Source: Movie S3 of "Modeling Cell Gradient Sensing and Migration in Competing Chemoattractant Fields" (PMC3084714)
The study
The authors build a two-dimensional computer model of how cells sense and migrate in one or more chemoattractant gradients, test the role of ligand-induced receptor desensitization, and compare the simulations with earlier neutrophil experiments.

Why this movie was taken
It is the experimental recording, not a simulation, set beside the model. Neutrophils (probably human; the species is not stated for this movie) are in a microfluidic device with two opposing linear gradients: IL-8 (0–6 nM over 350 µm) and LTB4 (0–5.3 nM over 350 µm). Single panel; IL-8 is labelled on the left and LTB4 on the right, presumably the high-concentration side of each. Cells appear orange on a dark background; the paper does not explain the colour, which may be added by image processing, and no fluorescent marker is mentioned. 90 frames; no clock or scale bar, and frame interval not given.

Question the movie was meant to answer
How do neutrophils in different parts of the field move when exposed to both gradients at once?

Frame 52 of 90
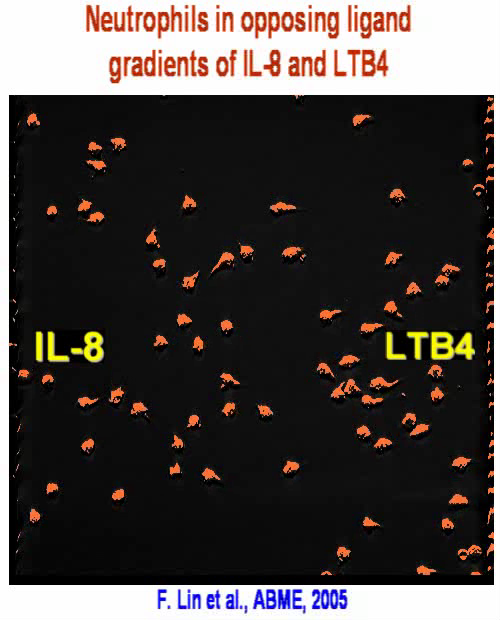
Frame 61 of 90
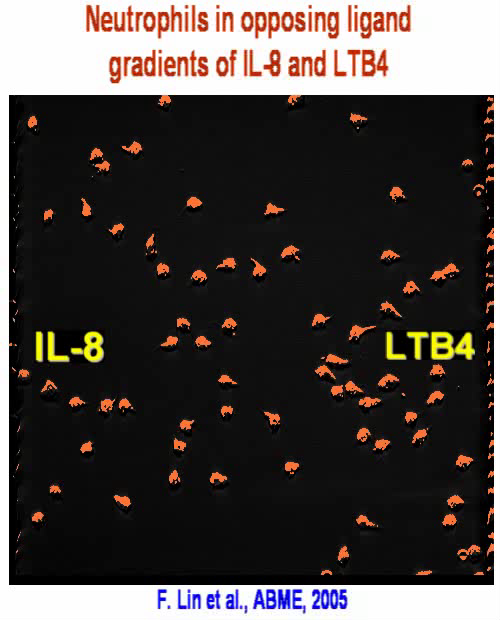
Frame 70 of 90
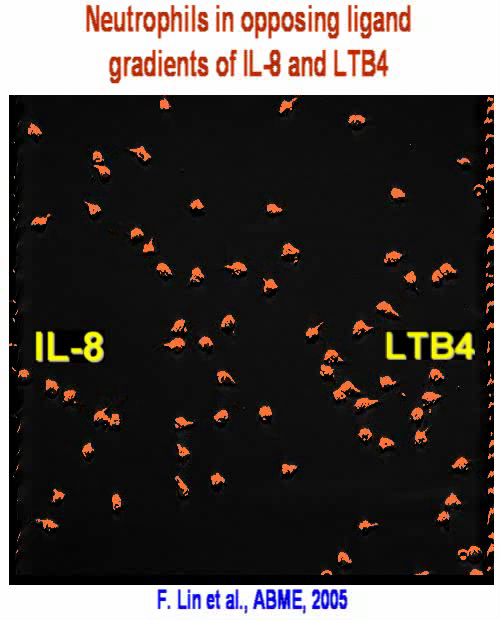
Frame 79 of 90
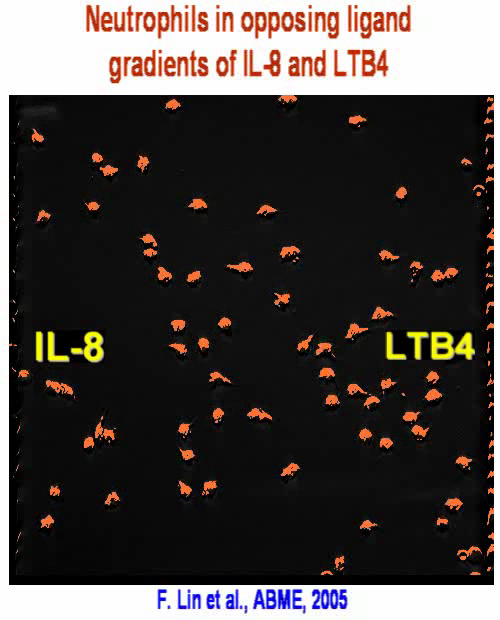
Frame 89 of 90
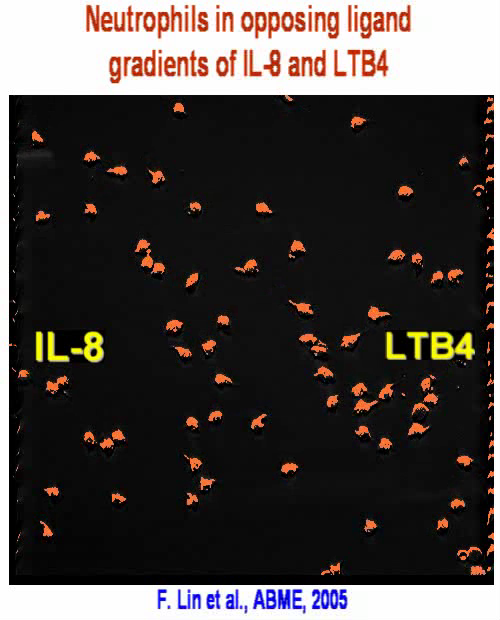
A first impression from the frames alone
Directional gain fades while crawling and polarity continue. Seen and recorded in the notes: the group's mean gain toward IL-8 is about 0.6 body length in each of the first two thirds and about 0.1 in the last, but total displacement falls only by about a quarter and many tails still point toward LTB4. Established: adaptation can uncouple sensing from motility. Inference: most cells are still well short of the middle, so a balance point is not a full answer; slow desensitization, a decaying gradient, crowding at the bunch or grip failure remain. A tail that still points correctly without gain makes loss of traction worth considering alongside loss of sensing.

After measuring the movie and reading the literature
Neutrophils keep crawling but lose their direction
Neutrophils that start beside an LTB4 source first crawl toward distant IL-8, but later in the movie most of them keep moving at the same speed with little common direction, usually well short of the middle.

Neutrophils between IL-8 and LTB4 tend to leave the nearer attractant for the farther one, which is why this movie is shown. The first reader noticed that cells starting beside LTB4 stop gaining ground late. What would explain it, a gradient dye or fresh cells added late, is absent, so only the behaviour can be judged.

The behaviour is real. Mean gain per third is 9.5, 8.5 and 1.7 px. Of 28 cells followed throughout, 21 gained less late. Of 16 chosen as movers from the first third alone, all 16 gained less in the last third than in the second. The group turns near frame 55, and the image does not drift. It is not universal: 10 cells still advance late, and single-cell turning times span frames 21-77.

What fades is direction, not movement. Step speed stays near 3 px per five frames while the direction cosine falls from 0.55 to 0.05. Sideways scatter grows. This speaks against loss of grip, though adhesion was not measured. Tails that remain still point toward LTB4, but they are half as common and, pooled, match displacement less well, 0.84 to 0.43. Cell by cell this is weak: the match fell in 8 of 14.

Arrival in the middle is not the main reason. Of 23 cells well to the LTB4 side of the midline at frame 60, 16 fell, and in one position band gain goes from 5.8 to -1.6 px per ten frames. Isolated cells lose direction too. Other bands are less clear: cells nearest the LTB4 edge barely change, the most advanced band falls only partly, and the central subgroup keeps a small gain. So elapsed time matters on average, not at every position.

The cause is inferred. Shifting receptor sensitivity would fit, and so would a weakening IL-8 gradient. Middle and IL-8-side cells show no matching break, but they had little such bias to lose.

The text I read treats loss of orientation as a matter of position; Figure 4 is steady-state model output, Figure 5D a still and 5C another assay. In Movie S1 new track nears the centre. I did not have the original 2005 paper. The nearest paper opened, PMC3897492, reports the same two ligands with early directed and later oscillating motion. What is left here is a fade of direction at steady speed short of the middle: a new case of a known kind, from one recording.

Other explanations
Weakening or shifted gradient (0.3): untested, no dye. For: group break is at frame 53-58 in upper, lower, near and far subgroups. Against: single-cell onsets span 21-77, and middle and IL-8-side cells show no matching break, but they had little IL-8-directed bias to lose, so this is weak.
Balance point (0.1 as main cause): the late group is 79% at x>330, and 16 of 23 such cells fell. The true balance point was not measured; midline is assumed.
Crowding (0.05 as sole cause): touching slows gain by 1.53 px per 10 frames, but isolated cells lose it too and 13 cells without close late contact go 15.0, 10.1, 1.0 px.
Loss of grip (0.05): opposed by unchanged step speed and greater sideways scatter. Adhesion itself was not measured.
Reversal beginning: 10 of 26 movers later return 8 px or more, 5 of 15 early movers go back over 5 px in the last third and 5 still advance. This looks more like spread than a common reversal; no random-walk null was run.
Tracking or image artefact (0.03): drift excluded; swaps in touching pairs cannot change the group mean much.

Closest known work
PMC3897492 (opened), nearest: neutrophils in opposing linear IL-8 and LTB4 gradients first move toward the distant source, then over up to 80 min change direction repeatedly and oscillate around mid-channel. Same: ligand pair, linear microfluidic gradients, early directed then later redirected motion. Left as new: fading of direction at constant speed, mostly well short of midline, with position and contact considered; no sustained oscillation is shown here.
PMC3084714 (opened): model in which orientation is lost at the centre by position.
PMC6856356 (opened): zebrafish Cxcr1 is desensitized and internalized at wounds while Cxcr2 sustains bidirectional motility; shows receptor trafficking can separate these, in vivo.
PMC9154114 (opened): CXCR2 blockade or TRPC6 loss shortens directional memory; imposed rather than spontaneous.
PMC5789854 (abstract only): directional patterns in mazes; time course not stated there.

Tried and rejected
Rejected: image drift; sorting of fast cells out of the near band, by paired data and by choosing movers from the first third only; crowding and midline arrival as sole causes. Weakened after checking: a nearly simultaneous stop (single-cell breakpoints 21-77); loss of tail-movement match as a general cell property (8 of 14 cells); loss of persistence (0.60, 0.38, 0.33, 0.06, 0.22 with wide intervals). Faint smear at upper left from about frame 74 comes after the break and away from the group. Not run: random-walk null for reversal; gradient, receptor and adhesion tests are impossible here.

